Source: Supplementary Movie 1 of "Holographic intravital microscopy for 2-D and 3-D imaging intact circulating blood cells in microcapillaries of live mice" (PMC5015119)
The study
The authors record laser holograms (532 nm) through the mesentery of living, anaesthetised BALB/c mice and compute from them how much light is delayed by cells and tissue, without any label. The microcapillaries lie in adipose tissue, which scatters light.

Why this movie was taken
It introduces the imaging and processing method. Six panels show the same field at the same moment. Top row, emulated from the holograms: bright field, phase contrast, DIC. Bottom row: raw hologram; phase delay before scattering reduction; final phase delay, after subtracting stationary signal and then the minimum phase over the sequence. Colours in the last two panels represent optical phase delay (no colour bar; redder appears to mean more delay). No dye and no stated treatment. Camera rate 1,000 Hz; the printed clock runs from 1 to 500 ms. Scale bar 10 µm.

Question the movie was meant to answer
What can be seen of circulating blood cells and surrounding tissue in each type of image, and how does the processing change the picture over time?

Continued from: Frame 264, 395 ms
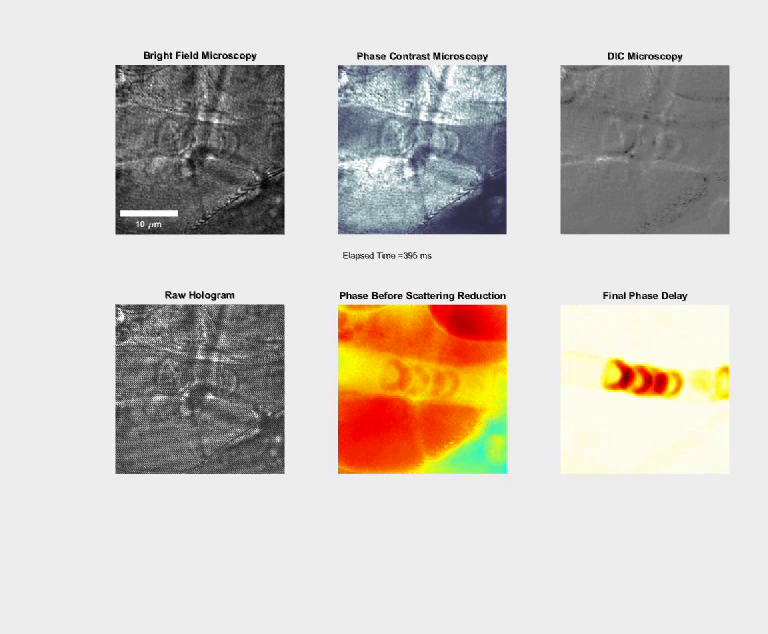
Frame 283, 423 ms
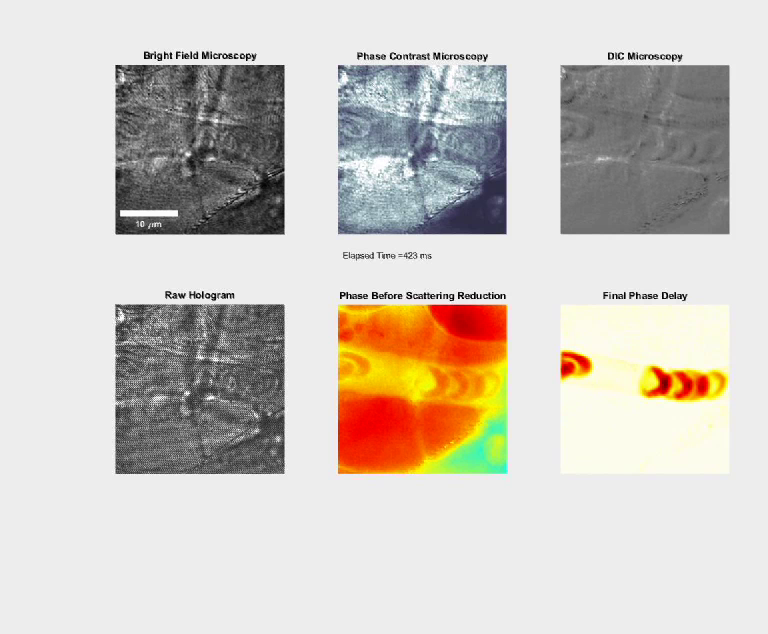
The pressure-driven flow keeps easing gently, and the red-cell train loosens as it travels. Its rear advances about 6.5 µm in 28 ms (0.23–0.24 mm/s) and its nose about 7.5 µm (0.26–0.27 mm/s), so the train lengthens from about 14 to 15 µm. Part of this difference belongs to the vessel, because the nose lies farther along the faster reach, but the lengthening is somewhat more than position alone would give.

The dense crescents keep their order while pale slits widen mainly toward the front. These cells are probably separating or tilting, which further weakens rigid adhesion. The trailing cell's hollow becomes more V-shaped, with both limbs spread toward the walls, so the cup is still adjusting to the flow.

A new haemoglobin-dense body ends the plasma-rich stretch, with about 5.5 µm now inside. Its nested arcs bulge downstream, suggesting one cup-shaped red cell or two overlapping ones. It trails the train by about 8.5 µm and is carried by the same weakened flow. The weakly delaying body has left, still unidentified.

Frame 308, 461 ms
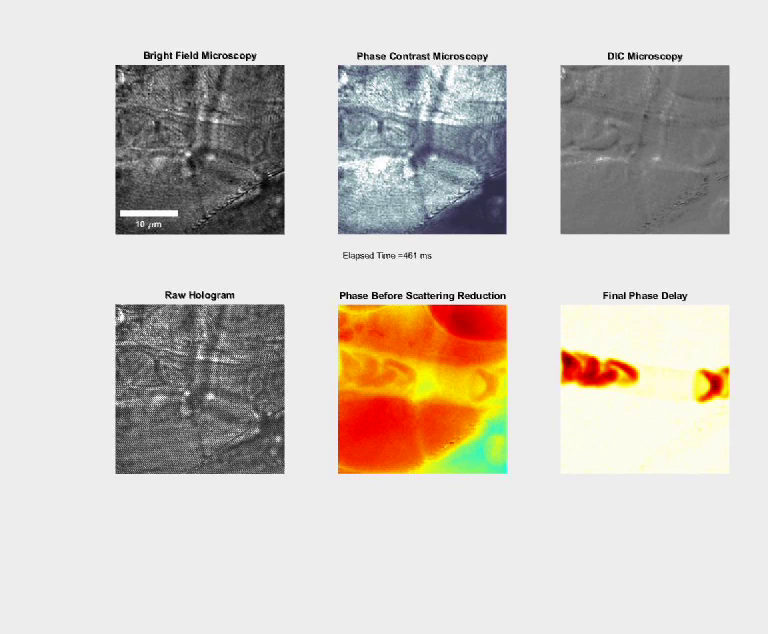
The red cells keep moving while flow eases slightly, to about 0.23 mm/s mid-vessel, and another crowded train enters more slowly than the one ahead. The departing train's rear advances about 9.3 µm in 38 ms (0.25 mm/s) and the new nose about 8.3 µm (0.22 mm/s), so the plasma gap grows from roughly 8.5 to 9.5 µm. The difference is about what their positions predict, since the newcomer is still in the slower upstream third; no extra drag on overlapping cells is needed to explain it.

The body I described at 423 ms as one or two cup-shaped cells is only the front of a train at least 13 µm long. Its lead cell arches into a hook with a pale hollow opening toward one wall, which fits an asymmetric, slipper-like red cell better than a parachute. Such slippers are known from strongly confined microchannel flow, where they run off-centre (PMC10994673). Behind it, a zigzag of haemoglobin-dense folds probably marks several tilted, overlapping cells.

The departing cell keeps its upstream-facing hollow, now rounder with a thin rear rim, perhaps because it is tilting or relaxing.

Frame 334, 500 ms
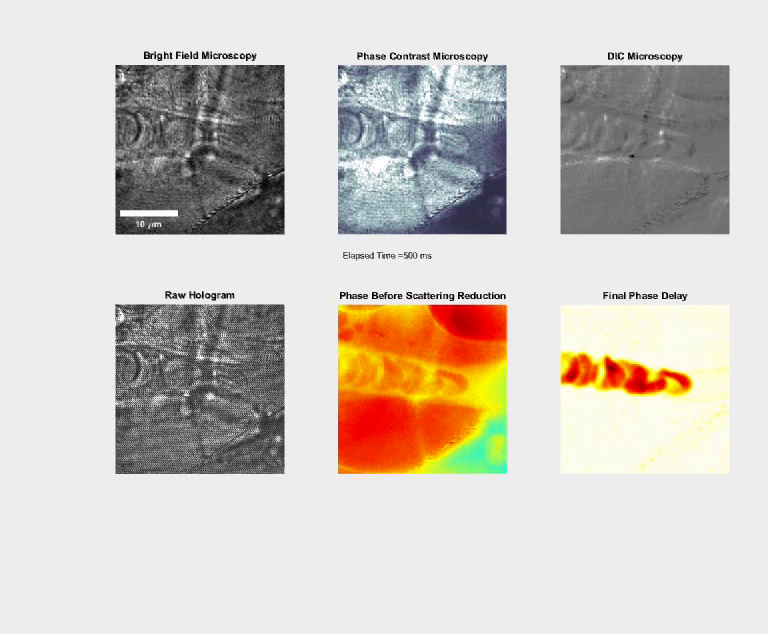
The pressure-driven flow has almost stopped slowing, near 0.22–0.23 mm/s mid-vessel, and the capillary ends the movie filling again with red cells. The new train's nose advances about 9.3 µm in 39 ms, near 0.24 mm/s, quicker than during entry because it has left the slower upstream third. The plasma gap ahead of it stays near 9 µm until the cupped cell leaves, so train and cup now travel in step.

The train is now at least 23 µm long. Behind its folded front group, a narrow pale slit precedes haemoglobin-dense crescents bulging downstream, probably nested cup-shaped red cells. The leading hook keeps its sideways hollow, supporting the slipper-like reading. The front group stretches by about 1 µm, as expected when its front reaches faster flow first, while its folds shift and partly merge, so these cells are probably also tilting or sliding over one another.

Over half a second, flow kept one direction while its speed rose once from about 0.2 to 0.35 mm/s and then fell gradually, probably reflecting changing pressure or resistance in the wider network.

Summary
A capillary in mouse mesenteric fat carries red blood cells between adipocytes in one direction, driven by the pressure difference along it. The cells nearly fill a lumen of about 5–6 µm, so they travel in near single file, bending and tilting, with plasma trapped between them.

Mid-vessel speed held near 0.2 mm/s until about 75 ms, rose smoothly to a plateau near 0.35 (about 180–235 ms), then declined gradually to 0.25 by 395–405 ms and 0.22–0.23 at the end. At every stage cells in the upstream third moved about 10% more slowly than those farther along, as expected if the lumen narrows slightly there, from about 5.6 to 5.3 µm. Supply was uneven: a packed train about 18 µm long (116 ms), a pale single cell (215 ms), a train of roughly 40 µm filling the visible vessel (264 ms), then shorter trains separated by plasma gaps of up to about 10 µm.

Red cells kept much of their shape during passage, but some trains loosened or refolded slightly. Trains entering upstream fell behind cells ahead mainly because of their position; extra drag from crowding is possible only as a small addition. A lone oval cell slightly outran its neighbours. Flow never visibly stopped, and the adipocytes stayed in place.

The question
The movie answers this clearly for image content and partly for cell identity. The emulated bright-field, phase-contrast and DIC views show red-cell outlines, folds and vessel borders, but fixed tissue crosses them. The raw hologram adds fringes. Before correction, adipocyte lipid dominates the phase delay and red cells appear as faint rings. The final panel isolates moving cells and gaps, including stacked cells (116 ms), a pale-centred cell (215 ms) and nested crescents (363 ms).

Over time, cells change while the fat nearly vanishes; a faint fat-border residue comes and goes. Stationary cells would also be removed. This movie has no colour bar, but Supplementary Movie 3 shows the same recording with a dry-mass scale. Read from that scale, the pale oval cell holds about 16–20 pg, close to one red cell (haemoglobin is 13–14 pg per BALB/c red cell, PMC11641541), so it is pale because it lies face-on, not because it lacks haemoglobin. The 18-µm stack holds about 140 pg, probably seven to ten cells, and the train at 395 ms about 78 pg, probably four to six. Overlap still prevents exact counts.

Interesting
First, speed rose by about three-quarters and fell again within half a second, in one smooth swell without an evident ripple at heartbeat rate. Breathing or changing resistance in neighbouring vessels could contribute. I am confident of the change, not its cause, since at most one cycle is visible. Longer recordings with ECG and respiration traces would test this. The fixed upstream slowness is equally clear; slight narrowing explains it well, though a vessel tilted out of the image plane could mimic it, which 3-D imaging would settle.

Second, stacked, cup-like, slipper-like and face-on red cells pass through the same segment (116–500 ms). In microchannels, slippers dominate at several millimetres per second and run off-centre (PMC10994673); flow here was more than ten times slower, so crowding, lateral position and entry shape may matter more than speed. I am moderately sure of the variety, but tilt and overlap can mimic it. Tomographic imaging of sparsely labelled cells, with speed varied, could separate these.

Third, a weakly delaying body about 3–4 µm across travels behind a red cell (327–395 ms). It carries only a few picograms, well below a whole red cell. It could be a platelet aggregate, a cell fragment or a thin tail of the cell ahead; a single mouse platelet would usually be smaller. My confidence in its identity is low. Anti-GPIb labelling alongside holography would test it.

